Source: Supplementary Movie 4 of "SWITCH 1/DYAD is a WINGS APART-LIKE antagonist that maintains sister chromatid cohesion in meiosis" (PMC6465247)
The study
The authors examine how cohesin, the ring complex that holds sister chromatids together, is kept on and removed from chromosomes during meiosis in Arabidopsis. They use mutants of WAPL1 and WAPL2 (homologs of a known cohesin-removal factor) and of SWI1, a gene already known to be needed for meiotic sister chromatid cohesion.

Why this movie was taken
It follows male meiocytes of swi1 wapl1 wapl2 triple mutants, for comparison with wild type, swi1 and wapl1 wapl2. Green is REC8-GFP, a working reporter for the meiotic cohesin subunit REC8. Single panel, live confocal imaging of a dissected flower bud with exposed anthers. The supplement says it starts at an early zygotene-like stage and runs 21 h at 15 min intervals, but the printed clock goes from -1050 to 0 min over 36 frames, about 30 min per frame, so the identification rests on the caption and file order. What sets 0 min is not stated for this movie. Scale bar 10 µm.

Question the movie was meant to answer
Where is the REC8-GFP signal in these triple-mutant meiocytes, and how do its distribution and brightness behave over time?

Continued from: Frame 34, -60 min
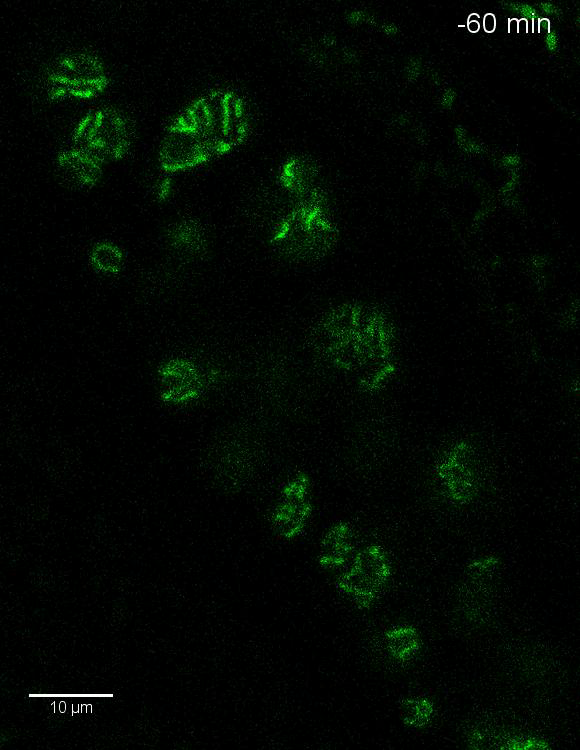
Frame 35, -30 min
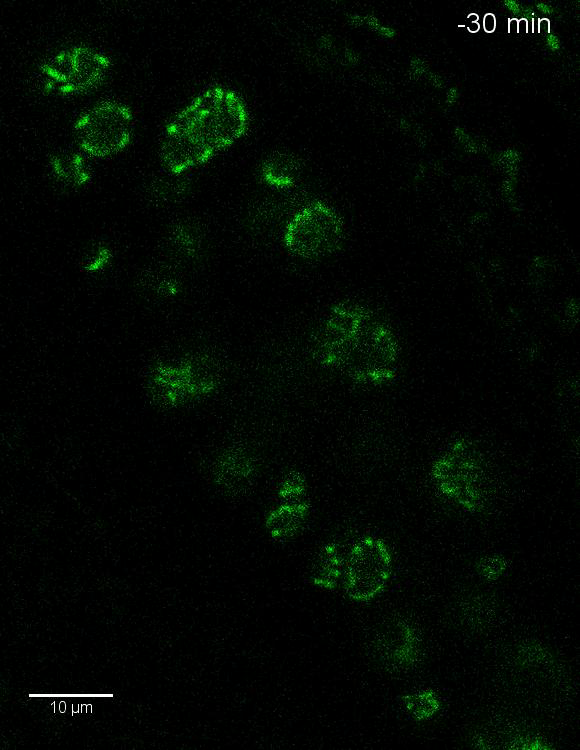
The meiocytes remain in prophase, with REC8-bearing chromosomes pressed against the inside of the nuclear envelope. Within 30 min, the parallel rods in the egg-shaped nucleus give way to a beaded rim with fainter strands inside, and its upper neighbour and a nucleus farther down the row change likewise. Chromosomes would hardly decondense in step, so the section has probably moved from threads running beneath the envelope to a level that cuts them crosswise. The two views together support bound cohesin on peripheral chromosomes.

The lower cluster nucleus, rods in haze before, now has a smooth round outline about 7 µm wide and a REC8-lined rim. That argues against the envelope breakdown and REC8 release I had left open there; the section was grazing it. Conversely, the thin 4 µm ring becomes a short bright bar, probably cut near its edge.

The mid-row nucleus keeps coarse strands. No chromosome separation or bulk REC8 loss is visible, so persistence holds, still short of anaphase.

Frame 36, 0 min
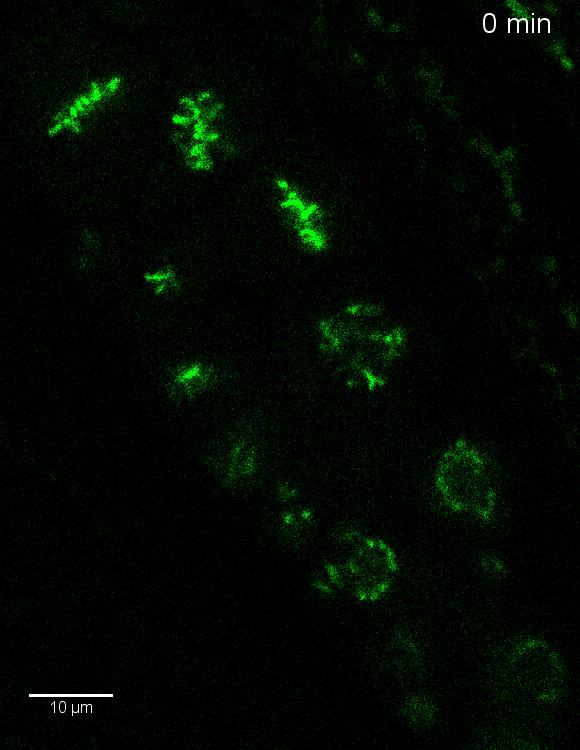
The most advanced meiocytes leave prophase and bring their chromosomes to a metaphase I plate, with REC8 still bound. Within 30 min, at the end that compacted first, the egg-shaped nucleus and the group of nuclei beside it toward the anther's tip give way to bright bars about 10 µm long, and a third bar stands where the cluster was. The middle plate is broader with projecting arms, perhaps still aligning or seen tilted. The round rims are gone and a faint REC8-GFP haze now fills the cells around the bars, so the envelopes have broken down and an unbound, nucleoplasmic share of REC8 has escaped. An unlabelled spindle has probably gathered the chromosomes.

The mid-row nucleus now holds separate REC8 clumps, resembling diakinesis, while nuclei toward the other end keep beaded rims, confirming the stagger along the anther.

In wild type, most REC8 leaves the chromosomes before metaphase I and this depends on WAPL (PMC4102442). In the swi1 movie, nuclear REC8 scatters into the cytoplasm at this step and leaves only faint bars; here most stays on the plates, as expected if SWI1 is dispensable once WAPL is gone. Cohesion itself is not tested: sister chromatids and bivalents are unresolved, and no anaphase is visible. Small bars only 4 µm long may be meiocytes cut off-centre.

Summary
REC8 helps close cohesin rings around sister chromatids. In other work, WAPL opens these rings during late prophase and separase cleaves the rest at anaphase; this triple mutant lacks both WAPL homologs and SWI1. From -1050 to about -300 min, the meiocytes kept REC8-GFP in intact, mostly round prophase nuclei, usually granular around a probable nucleolus, with little in the cytoplasm. Nuclear REC8-GFP rose by about 40% to near -600 min, then fell back toward its starting level as the nuclei grew from 8-9 to 9-10 µm. Strands became coarser near -240 min, beads lined the nuclear margin by -150 min, and thick REC8-bearing rods were clear at -90 and -60 min, so the chromosomes were compacting with cohesin bound. At 0 min, three meiocytes at one end carried bright metaphase I-like plates; their nuclear outlines were gone and a faint REC8 haze filled their cytoplasm. The mid-row meiocyte held separate clumps resembling diakinesis, and those toward the other end still had beaded rims. The recording ends before anaphase, so separase-dependent removal was not seen.

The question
REC8 stays in the nucleus throughout prophase, then visibly on compacting chromosomes and metaphase plates, with a minor free pool released when the envelope breaks down. Nuclear retention alone is not informative, since swi1 meiocytes also keep granular nuclear REC8. The difference comes late. In the swi1 movie no rods form, and most signal scatters within about 10 min of envelope breakdown, leaving faint bars. In the triple mutant REC8 lies on rods for over an hour, and the summed signal around one meiocyte changes little (about 5%) as its plate forms. In wild type nuclear REC8-GFP fades almost to background hours before 0 min, whereas wapl1 wapl2 keeps it on plates, like the triple mutant. This supports SWI1 protecting cohesin from WAPL, as later work concludes (PMC11148194). Absolute amounts remain uncertain because of focus shifts and possible bleaching, and the movie does not show that sister cohesion is restored.

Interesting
First, some meiocytes may contain several nuclei. At -150 min, three small REC8-lined nuclei lie together; at 0 min a single plate occupies their place, within one haze-filled cell, and another stands where at least two nuclei and a smaller one lay. Their chromosomes may have joined one spindle, perhaps after faulty premeiotic divisions or nuclei moving between meiocytes, as described in tobacco (PMC8138938). They are unlikely to be tapetum, because this kind of reporter is seen only in meiocytes (PMC6559805). Confidence is moderate to low, because focus shifts and cell borders are unlabelled. Membrane and tubulin markers with full z-stacks, plus earlier imaging, would test it.

Second, REC8 threads appear late. In the wapl1 wapl2 movie threads are clear for about 9 h before the plates; here they emerge only in the last 4 h. SWI1 may therefore help organise REC8 axes apart from blocking WAPL. Confidence is low, since starting stage and image quality differ; axis-protein staining of staged nuclei would test it.

Third, meiocytes compact in a staggered order, with plates at one end and beaded rims at the other. A graded developmental signal could set this. The order is fairly certain here, its cause unknown; imaging several anthers and wild type would test it. The egg-shaped nucleus also stays stretched from -240 min until it breaks down, while the mid-row nucleus changes back and forth, perhaps through cytoskeletal pulling; confidence is low.

